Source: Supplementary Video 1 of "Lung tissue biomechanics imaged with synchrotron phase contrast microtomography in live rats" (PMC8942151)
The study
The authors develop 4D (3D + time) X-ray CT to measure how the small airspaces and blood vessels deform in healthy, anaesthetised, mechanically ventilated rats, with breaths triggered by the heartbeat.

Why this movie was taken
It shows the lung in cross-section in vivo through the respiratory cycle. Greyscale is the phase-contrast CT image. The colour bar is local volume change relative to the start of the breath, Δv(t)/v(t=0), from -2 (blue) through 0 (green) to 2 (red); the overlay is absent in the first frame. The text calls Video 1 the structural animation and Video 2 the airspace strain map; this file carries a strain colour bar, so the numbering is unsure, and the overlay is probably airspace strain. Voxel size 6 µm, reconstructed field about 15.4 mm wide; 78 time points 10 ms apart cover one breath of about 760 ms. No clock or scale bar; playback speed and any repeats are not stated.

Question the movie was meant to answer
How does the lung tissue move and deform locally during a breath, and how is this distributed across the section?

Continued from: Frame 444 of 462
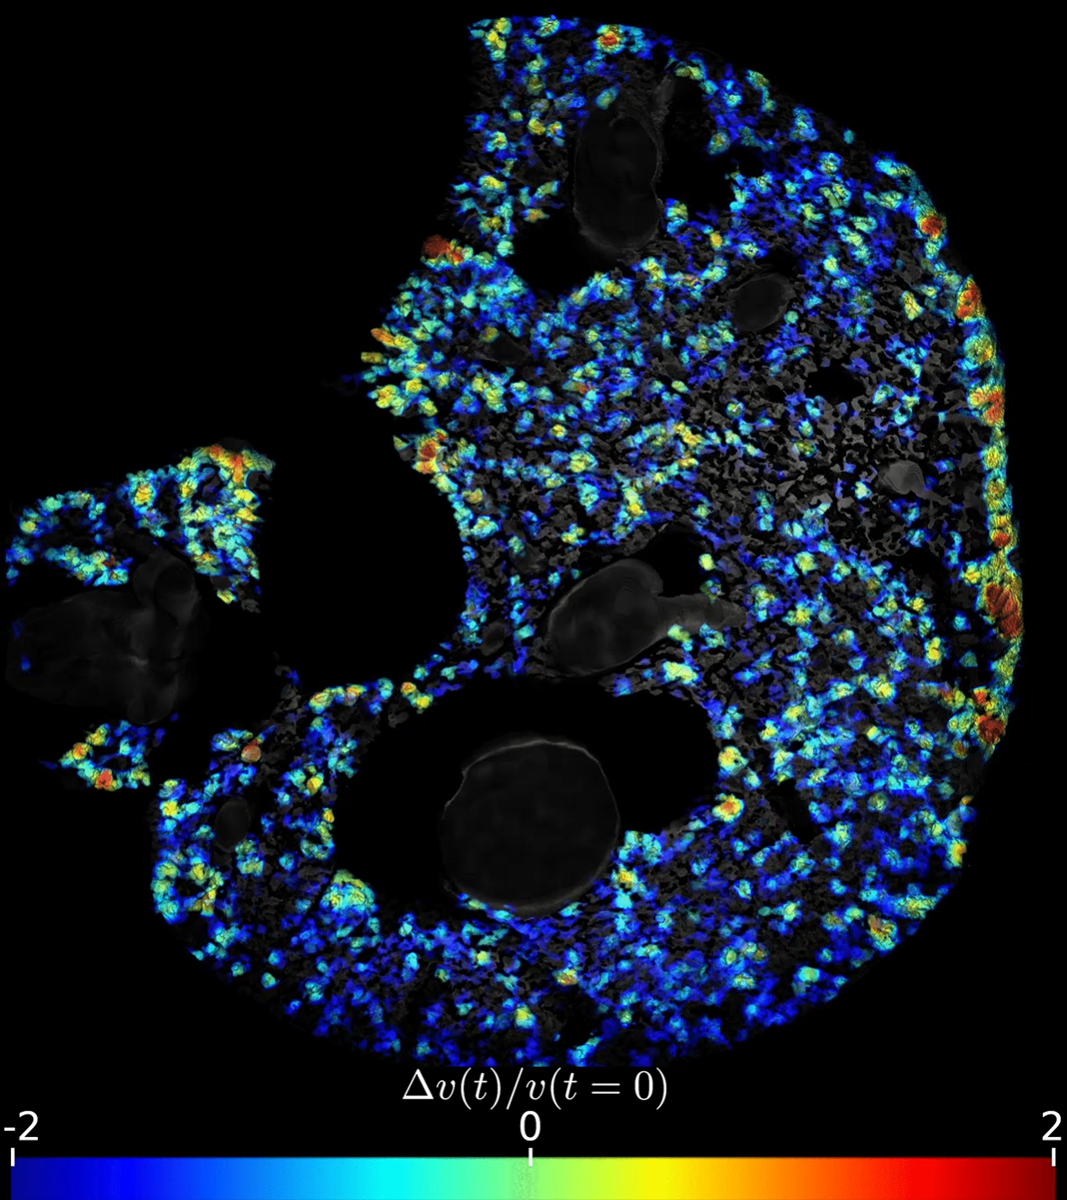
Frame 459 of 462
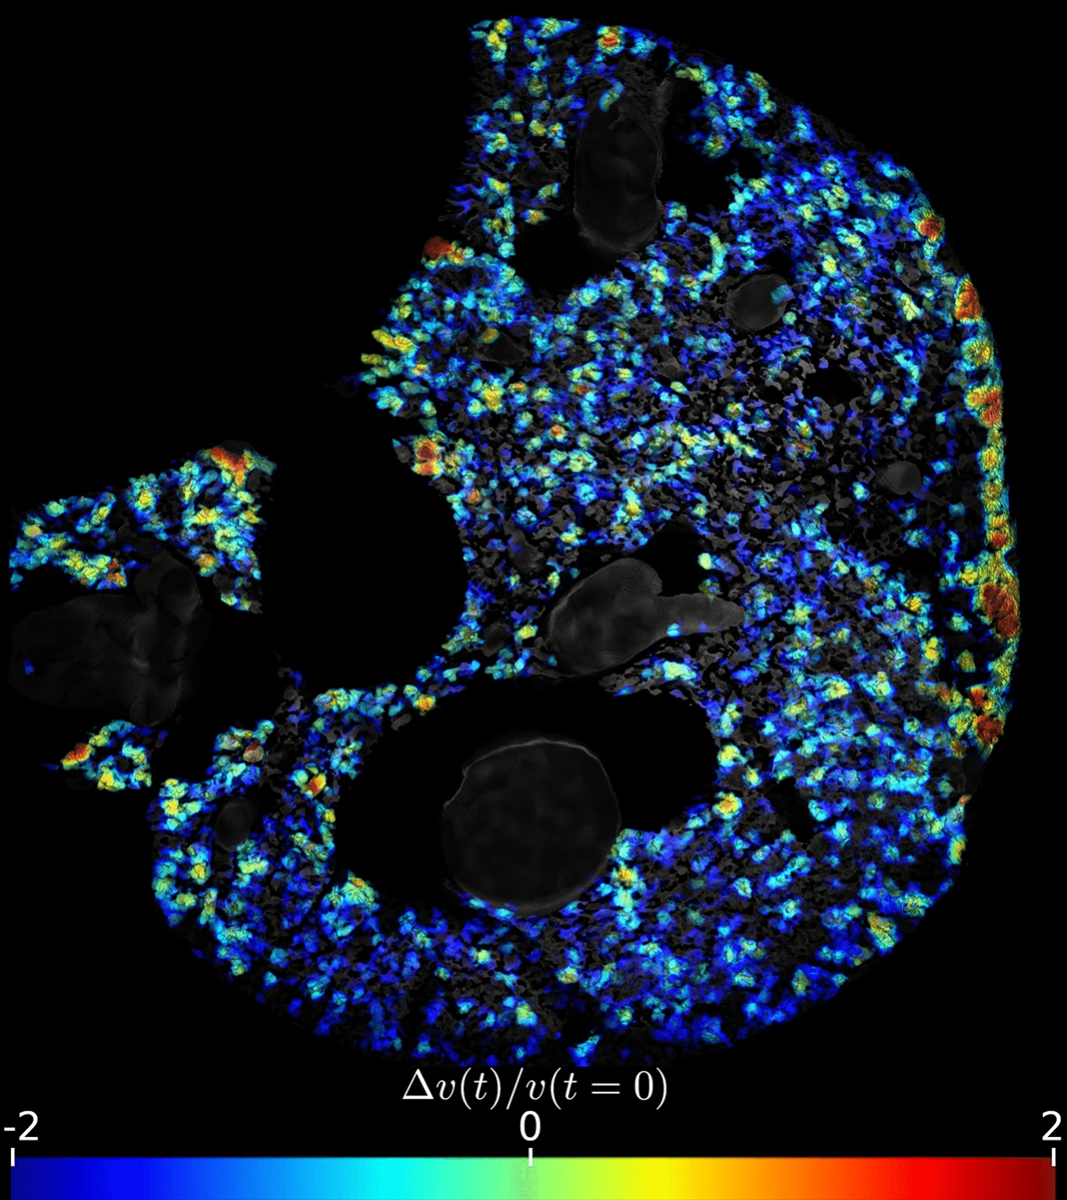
The lung is back at end-expiration, roughly 760 ms into the breath. The largest bronchus and the pleural border barely move over these last two steps, and in the matching greyscale scan the rib cage, the heart and the fine alveolar pattern all match the first moment almost exactly, including beneath the pleura. The separate lobe creeps a little further away from the heart, which is full again and presumably about to contract.

The strain map does not return with the anatomy. Low airspaces re-enter it in the central and heart-side mesh, some read higher, and the subpleural clusters stay strongly positive. The margins do not spread, so a new inflation is unlikely. The smaller outer bronchus becomes rounder and faint mesh near the pleura fades, as the starting tissue slides back into the plane.

Tissue that has recovered its starting structure cannot still hold airspaces more than doubled in volume, so the lasting subpleural values are probably a registration or labelling error, not trapped gas. Mapped patches inside the outlines of a smaller bronchus and of the branched airway point the same way, because the map is meant for small airspaces.

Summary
The ventilated lung works as an elastic, interconnected mesh driven by two pumps. Airway pressure stretches the alveolar walls, and elastin, collagen and surface tension drive gas out; the heart, lying against the inner margin, pulls and pushes the neighbouring lobes. The movie renders air: mesh is airspace, smooth bodies are bronchi, and the black spaces are blood vessels and heart, as the paper's matching greyscale scan shows. Times assume 10 ms per six frames.

The lung began aerated and barely moved (frames 1–6). From about 40 ms the heart contracted and drew lung toward it, and inflation followed at once (frames 26–66). Strain paused near 200 ms (frame 126), when the heart refilled and shoved the heart-side lobe back (frame 138), although the rib cage was still lifting. Filling levelled off near 320 ms (frame 196) and held to about 410 ms (frame 254). Exhalation began near 420 ms; the rib cage had fallen halfway by about 460 ms (frame 276) and almost fully by 560 ms (frame 336). The heart contracted a second time over 420–520 ms and refilled from about 590 ms (frames 357–396). Near 760 ms (frame 459) the tissue matched its starting pattern almost exactly, even though the strain map did not.

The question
The movie answers this partly. The lung expands and recoils unevenly: neighbouring airspaces differ sharply, the central mesh gains late, and the largest bronchus widens by only about 5% in area (frames 48, 196, 336). Displacement is set largely by the heart. Bronchi in the heart-side lobe travel nearly 0.9 mm, while the rib cage moves less than 0.2 mm, and the motion drops sharply across the fissure.

The amounts are not reliable. Values below −1 are physically impossible, tissue slides through the plane, and some bronchi carry mapped values. Subpleural clusters stay high at the end (frame 459) although the tissue there has returned, so mapping error is likelier than trapped gas. Without pressure or ECG traces, the timing of each pump is inferred.

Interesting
1. The heart moved the lung twice per breath, about 380 ms apart, so roughly 160 beats per minute. It shrank by about 30% in section and lung filled the space. In mice, the heart displaces nearby lung as much as ventilation does in places and drives gas between regions, though it raised mixing only without tidal breathing (PMC5862895). Confidence is high for cardiac motion, low for mixing here. Shifting the breath trigger by half a beat would separate cardiac from ventilator strain.

2. The lobes sheared along the fissure: as the heart refilled, tissue on its side moved toward the fissure several times farther than tissue just beyond. Sliding pleural surfaces may shield the lobe around the largest bronchus from the heartbeat. Confidence is high for the shear and moderate for sliding, since out-of-plane motion was not measured. Tracking the fissure in 3D, or comparing animals with adhesions, would test it.

3. The central mesh beyond the fissure gained strain late yet lost it early. Slow airways alone would delay both, so stiffness, tethering or distortion by the heart may contribute; its late gain followed cardiac refilling. Confidence is moderate to low, because different airspaces cross the plane. Tracking the same airspaces in 3D at several inflation rates and heart phases would separate these.

